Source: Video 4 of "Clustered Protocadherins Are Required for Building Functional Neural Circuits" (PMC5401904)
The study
The authors study mice lacking all 58 clustered protocadherins, neuronal cell-surface recognition molecules, and ask what these proteins do in neuronal survival, in circuit activity and in contacts between neurons.

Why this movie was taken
It is the control recording for spontaneous activity in culture; a companion movie shows mutant neurons. Hippocampal neurons were dissociated from E16.5 mouse embryos and grown for about 20-21 days, when they form clusters of cell bodies linked by axons. Controls have two, or at least one, intact copy of the protocadherin clusters, plus a TAF7 transgene. Cells are loaded with the calcium dye Oregon Green BAPTA-1 AM (green, brighter when calcium rises). Single panel, one cluster, live confocal imaging, no stimulus mentioned. The methods give a field of 105.9 x 105.9 µm imaged every 100 ms for 2 min; no clock or scale bar is visible in the frames seen, and playback speed and any cropping are unknown. The file has no descriptive caption; the control identity comes from the text and file number.

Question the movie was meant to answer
How does calcium change over time in the individual neurons of a cluster, and how do the neurons compare with one another?

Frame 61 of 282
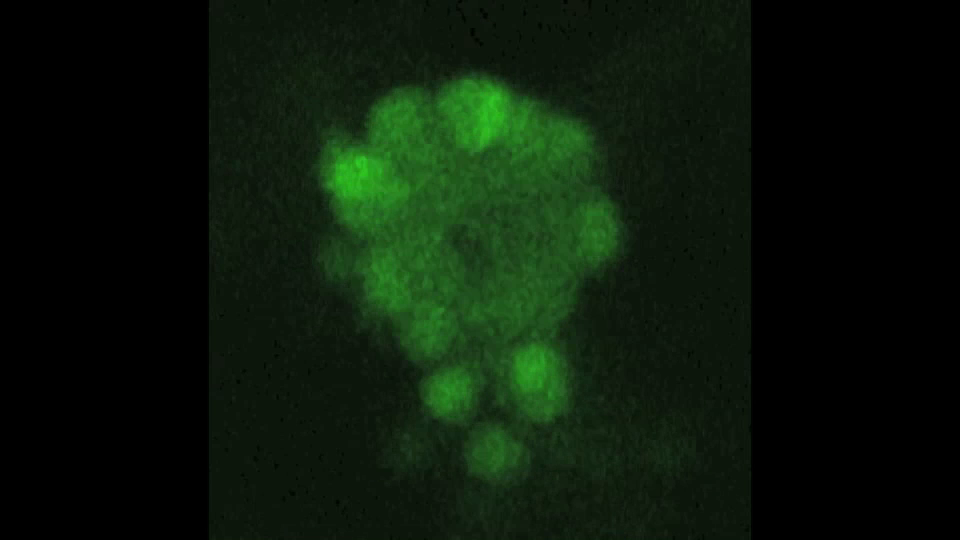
Hippocampal neurons, about three weeks in culture, have gathered into a cluster: rounded cell bodies crowd the rim and a few sit at one end, around a dimmer, textured core that probably holds neurites and out-of-focus cells. Axons to other clusters are not resolved. These control neurons keep at least one intact set of clustered protocadherins, whose isoforms are known to mediate homophilic recognition between neurons.

In cultures of this age, neurons typically fire without a stimulus because they excite one another through recurrent synapses, while inhibitory neurons restrain and shape that firing. Each spike burst opens voltage-gated calcium channels, and glutamate can add entry through NMDA receptors. Calcium then binds Oregon Green BAPTA-1 in the soma until pumps, exchangers and buffers bring it down, more slowly than the spikes themselves. The recording can therefore show whether neurons rise together, as a coupled network would, or separately.

At this moment one soma at the flank, one at the opposite rim and one near the narrow end outshine their neighbours. Part of that is activity: since the previous frame the flank neuron has brightened by about 12% over its resting level, the right narrow-end cell by up to 18% and the core by about 11%, while the other somata stay flat. The rest is lasting brightness, which this single-wavelength dye also owes to loading, focus and resting calcium, so only changes within each cell count as activity.

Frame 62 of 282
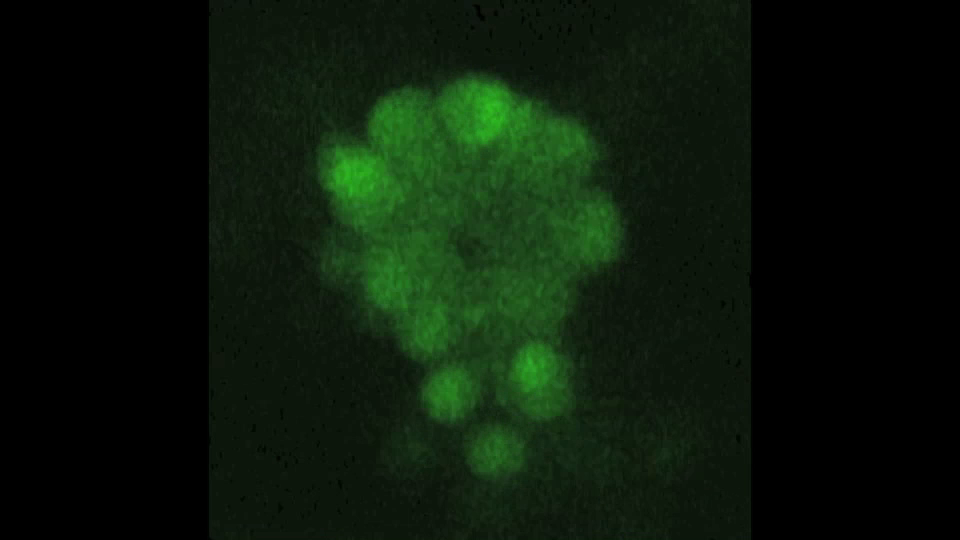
Calcium is falling in the neurons that had just been active. The bright flank neuron loses most of its rise in this one step, and the core returns to rest. The right narrow-end cell comes down more slowly, keeping part of its rise. The other rim somata and the other narrow-end cells barely change, so the fall follows cell outlines and is not a dimming of the field.

This is what clearance after a few spikes would look like: buffers, pumps and exchangers take up a small calcium load once the channels have closed. The time between frames is not stated, so the decay cannot be given in seconds.

Two cells on opposite sides of the cluster were raised together while the somata between them stayed quiet. Shared input could do this, but one coincidence is not evidence of coupling, and a network burst should have loaded many more somata. Isolated spikes may also go undetected.

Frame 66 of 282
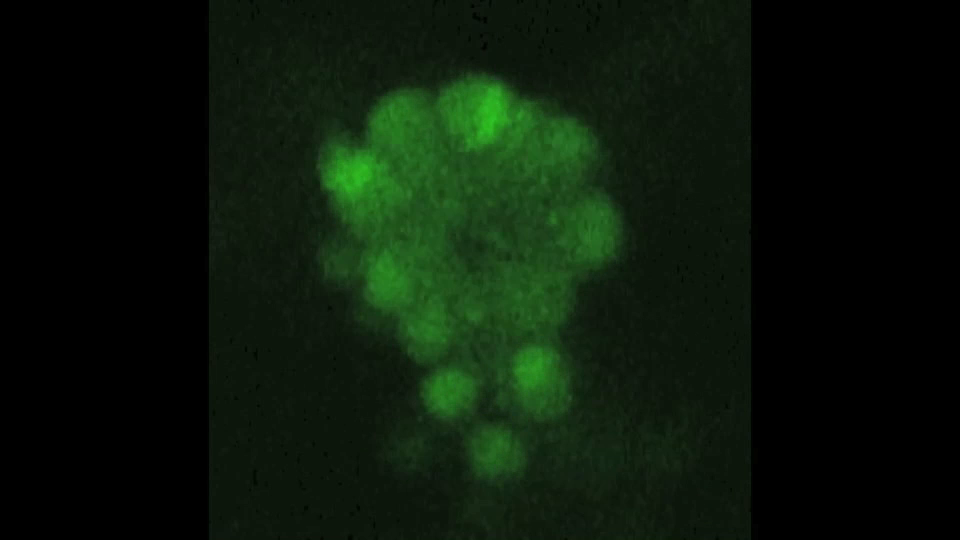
A small group of neurons on one side raises its calcium late in this interval. After several steps near rest, the lower flank neuron, the core region just inside it and the bright flank neuron all rise together at frame 65, each by about 9 to 12%. One frame later the two flank neurons still hold about half or more of the rise, while the inner region is back at rest. The left and farthest narrow-end cells, the neuron on the opposite side of the cluster and most rim somata stay flat.

Near-simultaneous spiking, probably from shared excitatory input, would open voltage-gated calcium channels in these cells together, and the retained signal fits calcium still bound to the dye. The lower flank neuron therefore did not act alone: its upper neighbour took part.

Only a few cells are clearly involved, so this is local recruitment and not a network burst. Each rise is only a few times the frame-to-frame noise, but it follows cell outlines.

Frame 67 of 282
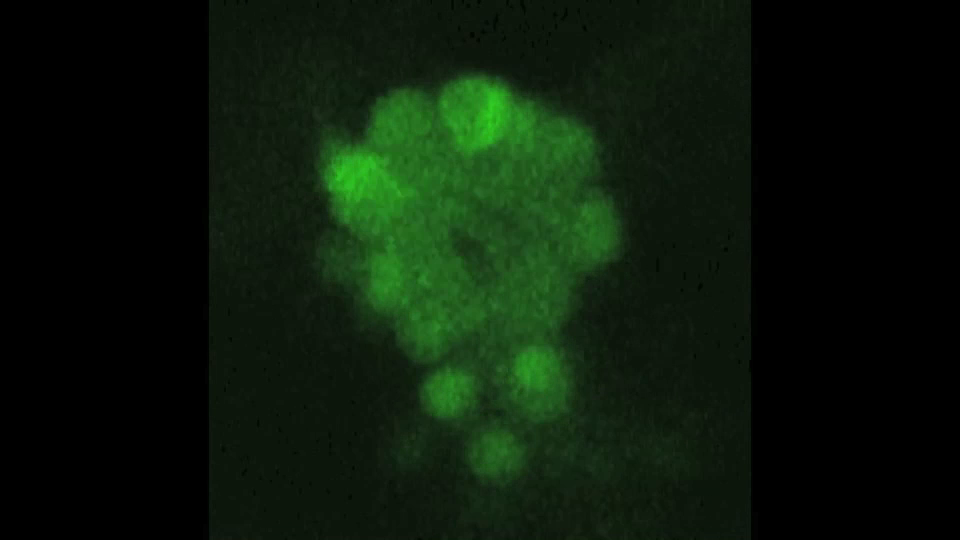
Neurons on the flank side of the cluster undergo a shared calcium rise. Over this single step the bright flank neuron, already partly raised, climbs to about 15% above rest, the core lifts by up to 19%, and the main body of the bright rim neuron rises by about 12%. The lower flank neuron and the region inside it add about 8 to 10%. The soma wedged between the bright flank and bright rim neurons stays flat, as do the far-side rim neuron and the left and farthest narrow-end cells, which rules out a uniform change in illumination.

A fast, regional rise is what recurrent excitation would produce: spikes spread through synapses, and voltage-gated channels and NMDA receptors admit calcium in several cells almost together. The core signal probably combines neurites and out-of-focus somata. The silent soma in the midst of active ones may be weakly connected, inhibited or not a neuron.

The event reaches one side of the cluster only, so it falls short of a burst that recruits every cell. The lower flank neuron again rises with the bright flank neuron, as it did two frames earlier.

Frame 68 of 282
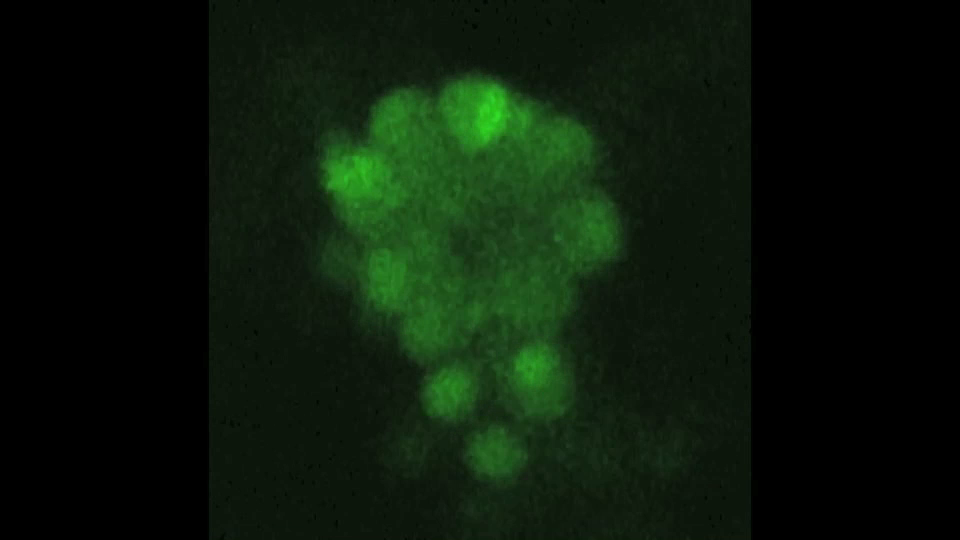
The shared calcium rise is ending in most of its cells, but not at the same pace. The flank neuron falls from about 15% to 2% above rest and the core returns fully, whereas the bright rim neuron is still active: its main body keeps about 10%, and its intense side climbs further, from about 5% to 12%.

Buffers, pumps and exchangers would clear a small load quickly once spiking stopped, so the flank neuron and the core neurites probably fired only briefly. The rim neuron may have kept spiking for longer, or may clear calcium more slowly. Its intense side lags the rest of the soma, which would suit an overlapping second cell, or a compartment holding more dye, since the dye itself buffers calcium and slows its removal.

Neurons in the same event thus differ in timing. The narrow-end cells again stay nearly flat, and no further somata are recruited, so the activity does not spread into a burst of the whole cluster. The different time courses in neighbouring cells make flicker or a focus change an unlikely cause.

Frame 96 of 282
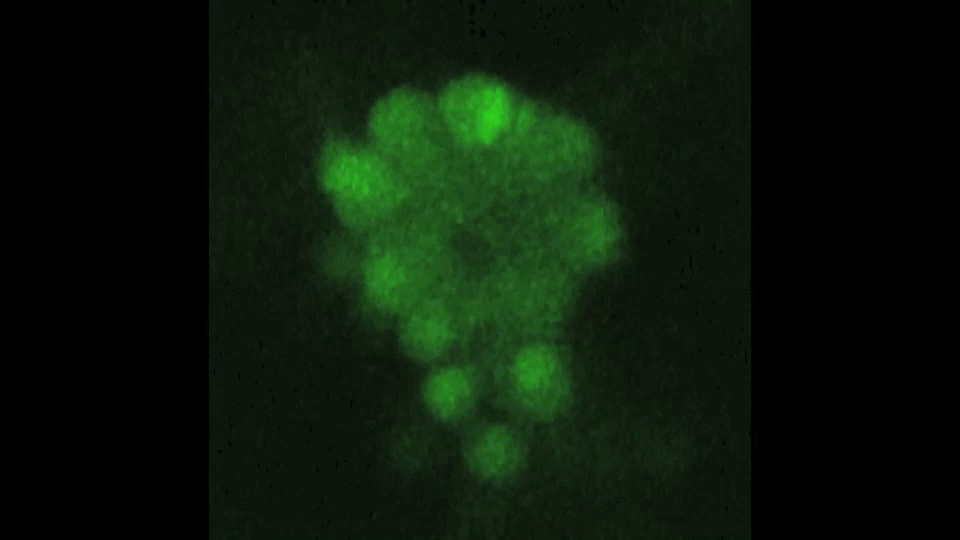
The control neurons fire in brief, separate events during this interval. The bright rim neuron first lets its calcium fall back over about five frames. The lower flank neuron and the region just inside it then rise slightly at frame 74. At 83 the right narrow-end cell rises by up to 20%, together with a dim cell just outside the flank. The soma between the lower flank and the narrow end rises by about 16% at 88 and 13% at 95, keeping part of each rise for a frame or two.

Each event appears within one frame and fades over the next one to three, the shape expected when one or a few spikes open voltage-gated calcium channels and buffers, pumps and exchangers then clear the load. In mouse hippocampal cultures of this age, the size of such spontaneous calcium events rises with the number of action potentials (PMC9917029), so these small ones probably reflect few spikes.

Different neurons lead at different times, and most somata sit out each event. Excitation therefore reaches threshold in single cells or pairs without visibly recruiting the group, perhaps because inhibition restrains it. The lasting lead of the flank and rim neurons still reflects loading, focus or resting calcium as well as activity.

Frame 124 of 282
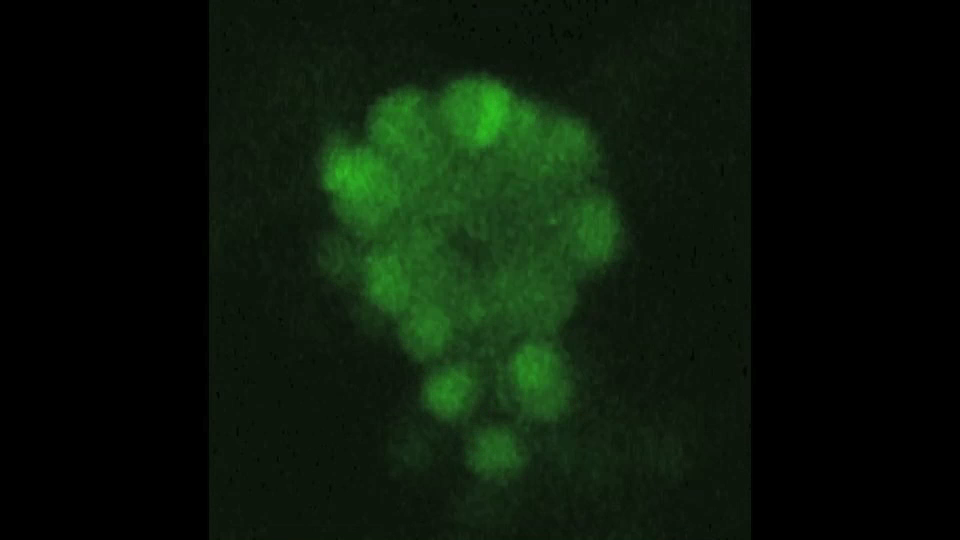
Several neurons show brief calcium transients in this interval, mostly at different times. The bright rim neuron and the soma between the lower flank and the narrow end rise at frame 98, the bright flank neuron at 104, and the region inside the lower flank neuron at 107, by about 28%, with the lower flank neuron itself gaining about 9%. The flank and right narrow-end cells rise together at 113.

Frame 115 is the widest event: the flank neuron, the lower flank neuron, the soma below it, the right narrow-end cell and the far-side rim neuron all gain about 10 to 15%. The left and farthest narrow-end cells and the soma between the flank and rim neurons do not. The far-side neuron had been silent until then. Shared excitatory input or a chain of synapses could bring such separated cells to threshold within one frame.

Most of this signal is gone within one to three frames, so spiking was probably short, and the flank neuron rises again at 117. Participation changes from event to event, which fits a network whose cells share some inputs but are not driven as one unit. The rim neuron's intense side stays bright throughout, which more probably reflects an overlapping cell or uneven dye than lasting activity.

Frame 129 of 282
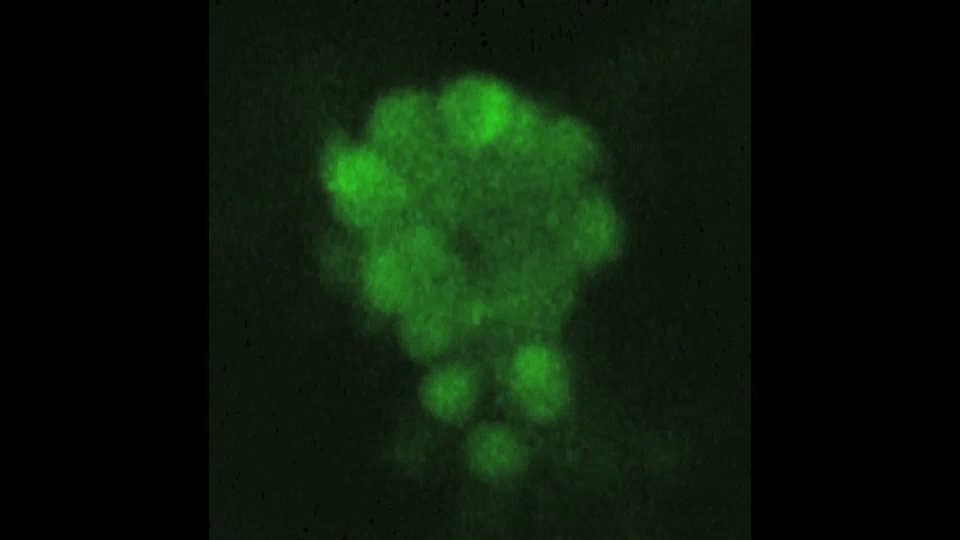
Neurons on the flank side and one at the narrow end raise their calcium together in the last step, after four quiet steps. A round soma just inside the lower flank neuron brightens by about 28% and emerges from the core; the lower flank neuron and the bright flank neuron gain about 10% each, the right narrow-end cell about 7 to 14%, and the core about 12%.

Spikes probably opened voltage-gated calcium channels in these neurons within one frame. Shared synaptic input could recruit them together, though one frame cannot show which cell led. The inner soma shows by far the largest rise, so it probably fired most. The core signal suggests neurites or deeper cells taking part.

The left and farthest narrow-end cells, the far-side rim neuron and the soma beside the bright flank neuron do not follow, so participation is uneven: they may be less strongly driven or inhibited. Sharp boundaries between responding and silent neighbours make a focus shift an unlikely cause. The inner soma and the lower flank neuron also rose together about 22 frames earlier, at 107, so this pair is recurring.

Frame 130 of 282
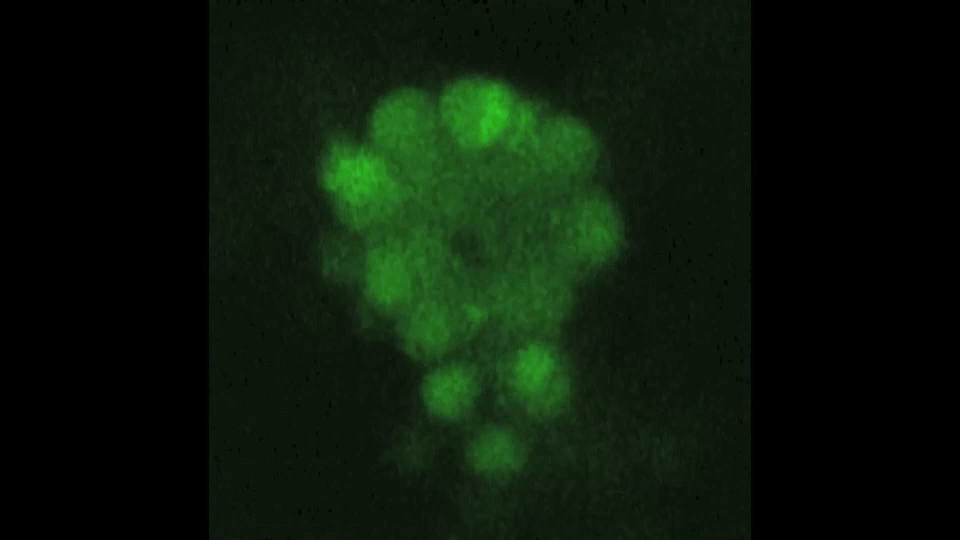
Calcium is cleared from the neurons that rose one frame ago. The round soma inside the lower flank neuron falls from about 28% to 4% above rest and sinks back into the core. The lower flank neuron returns to rest, the bright flank neuron keeps about 3%, and the right narrow-end cell still holds about 4% in its brighter zone. Cells that had not risen do not change.

The loss is confined to the cells that gained, as expected when buffers, pumps and exchangers remove a small load after a few spikes. How fast this is cannot be judged without a known frame interval. In patch-loaded cortical dendrites the same dye decayed with a time constant of about 180 to 220 ms after one spike (PMC2034355); somata usually clear more slowly.

The small residue in the flank and narrow-end cells shows that somata empty at different rates. The event did not propagate to the silent cells, so recurrent excitation died out after one round of firing, perhaps limited by inhibition or weak synapses.

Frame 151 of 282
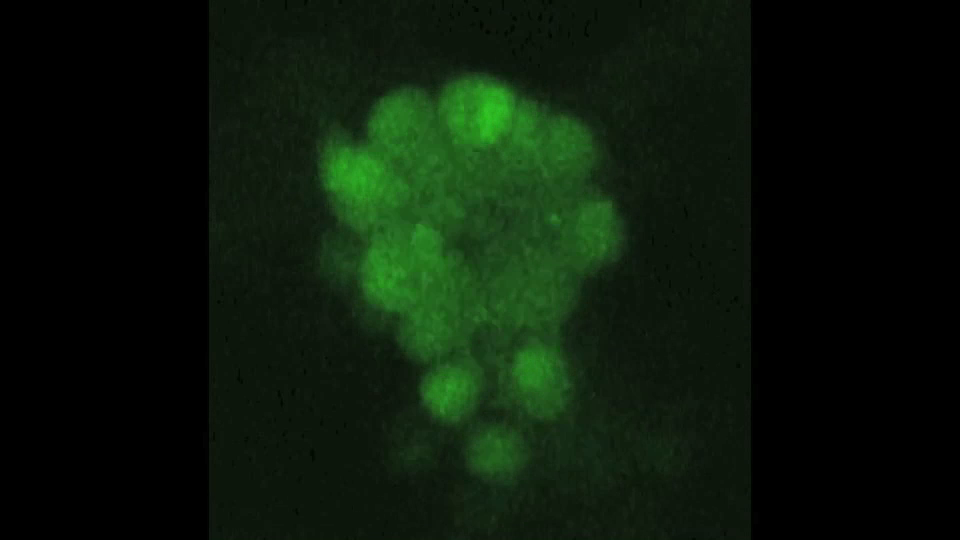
Neurons in this cluster fire several brief, local calcium transients, the largest at the end. At frame 136 the soma between the lower flank and the narrow end rises by about 15%, with smaller rises in the flank, lower flank and right narrow-end cells. At 141 the bright rim neuron rises alone, by about 13%, with its intense side following and fading later. The soma inside the lower flank neuron flickers up at 148.

At 151 that inner soma climbs by about 35% and the lower flank neuron by about 15%. The left narrow-end cell, silent until now, gains about 10%, and the body of the bright rim neuron about 9%. The bright flank neuron and the right narrow-end cell stay almost flat, although both joined the same pair at 129.

The inner soma and lower flank neuron are thus the constant partners, while their companions change. Shared synaptic input or a direct connection would open voltage-gated calcium channels in both; light from the larger inner soma could also spill into its neighbour. No burst of the whole cluster develops.

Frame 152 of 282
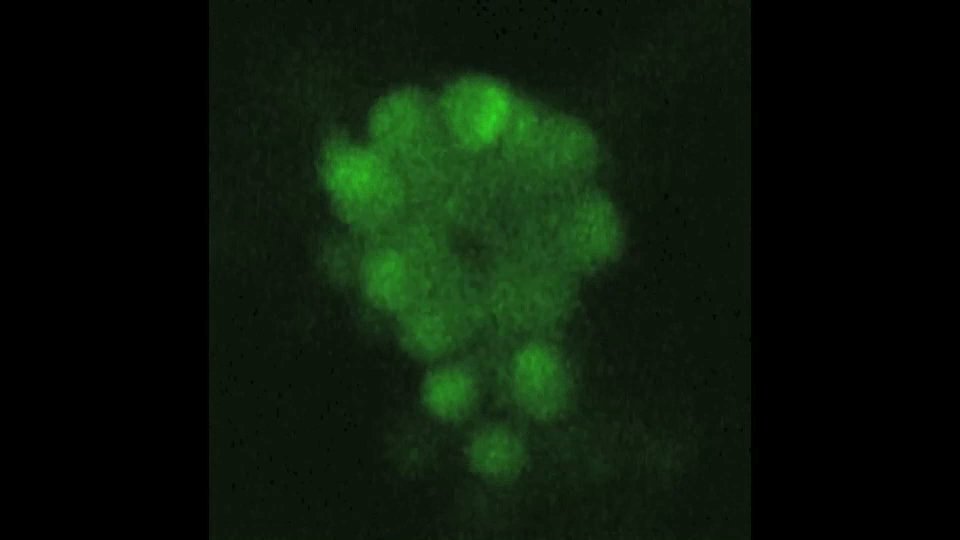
The round soma inside the lower flank neuron loses nearly all of its calcium rise in one step, from about 35% to 2% above rest, and merges back into the core. The lower flank neuron keeps about half of its smaller rise, the left narrow-end cell about 4%, and the rim neuron's body falls back as well. The bright flank neuron and the right narrow-end cell, which had not risen, stay level.

The fall is therefore confined to the cells that gained. That fits one or a few spikes per cell, with calcium then cleared by buffers, pumps and exchangers, and fits focus or illumination poorly.

The two partners empty at different rates. The lower flank neuron's slower fall suggests that it holds more dye, which buffers calcium and delays its removal, or that it fired slightly later. This also argues that its signal is not only light spilling over from the inner soma. The wider cluster has not been recruited.

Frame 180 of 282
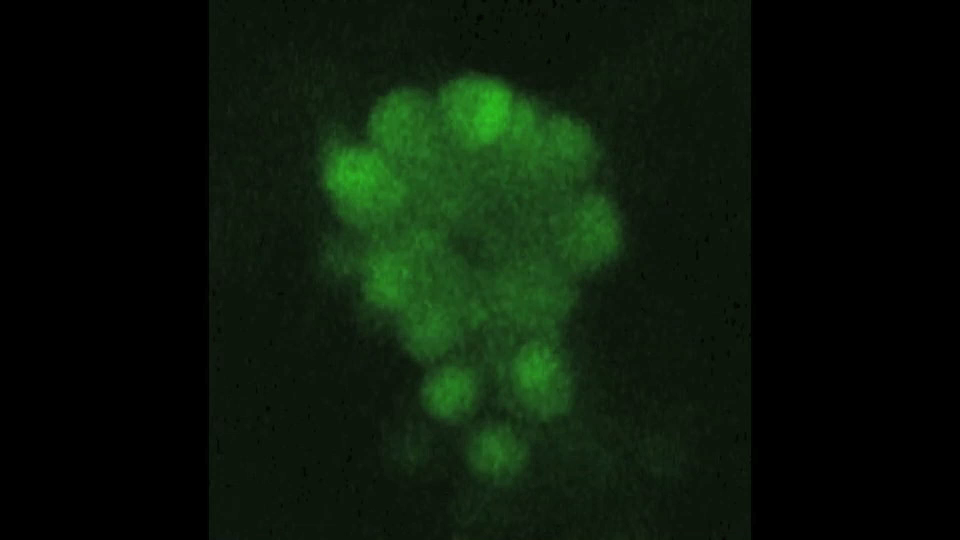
Calcium transients recur in separate parts of the cluster throughout this interval. The soma between the lower flank and the narrow end fires alone at frame 156, rising by about 17% and keeping half of it one frame later. At 166 the farthest and right narrow-end cells rise together by about 11 to 12%, with the dim cell outside the flank, while the main body of the cluster stays at rest.

The inner soma and the lower flank neuron then rise together three times in quick succession, at 169, 173 and 178: by about 26 to 30% in the inner soma and 10 to 14% in its partner. The bright flank neuron joins only at 169, and the bright rim neuron mainly at 178. Such repetition probably reflects bouts of synaptic drive, with voltage-gated channels admitting calcium in both cells each time and clearance completed before the next.

The pair's joint activity is now well supported, and it is dissociable from the flank, rim and narrow-end cells. The active group therefore shifts between neighbouring sets of neurons, as expected if local excitation is strong enough to fire a few cells but not to spread, perhaps because inhibition limits it.

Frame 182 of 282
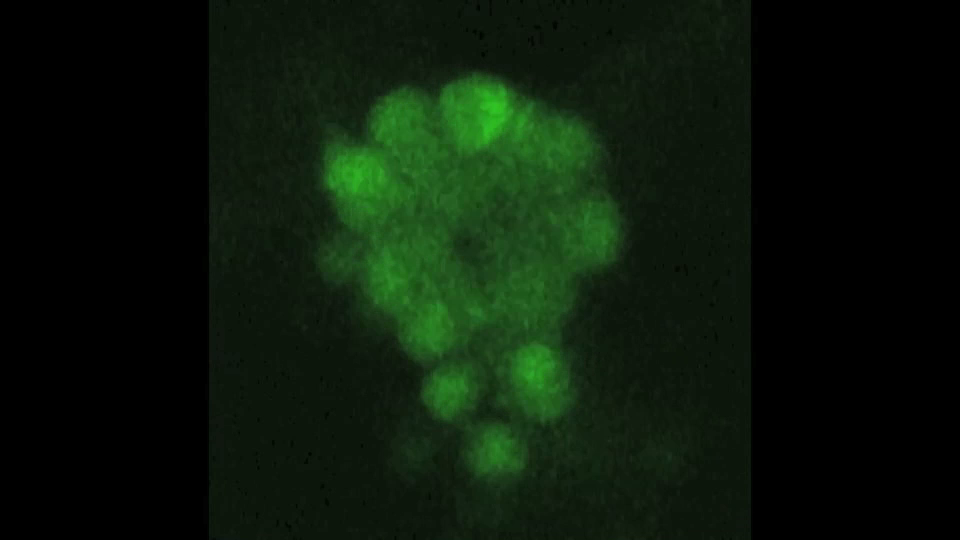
A group of cells at the narrow end of the cluster raises its calcium together in the second step. The farthest narrow-end cell gains about 21%, the soma between the lower flank and the narrow end about 18%, the right narrow-end cell 11 to 17%, the dim cell outside the flank about 14%, and the core about 10%. The left narrow-end cell, though lying among them, stays nearly flat, and so do the bright flank and lower flank neurons.

Shared excitatory input probably brought these cells to spike threshold within one frame, letting calcium in through voltage-gated channels. Two of them, the farthest and right narrow-end cells, also rose together at frame 166, so they may share a driver, and the soma above them now joins.

The pair inside the flank, active a few frames ago, does not take part, apart from a weak gain in the inner soma. Excitation thus recruits one local group while a neighbouring group rests, which a focus or illumination change would not do. This is not a burst of the whole cluster.

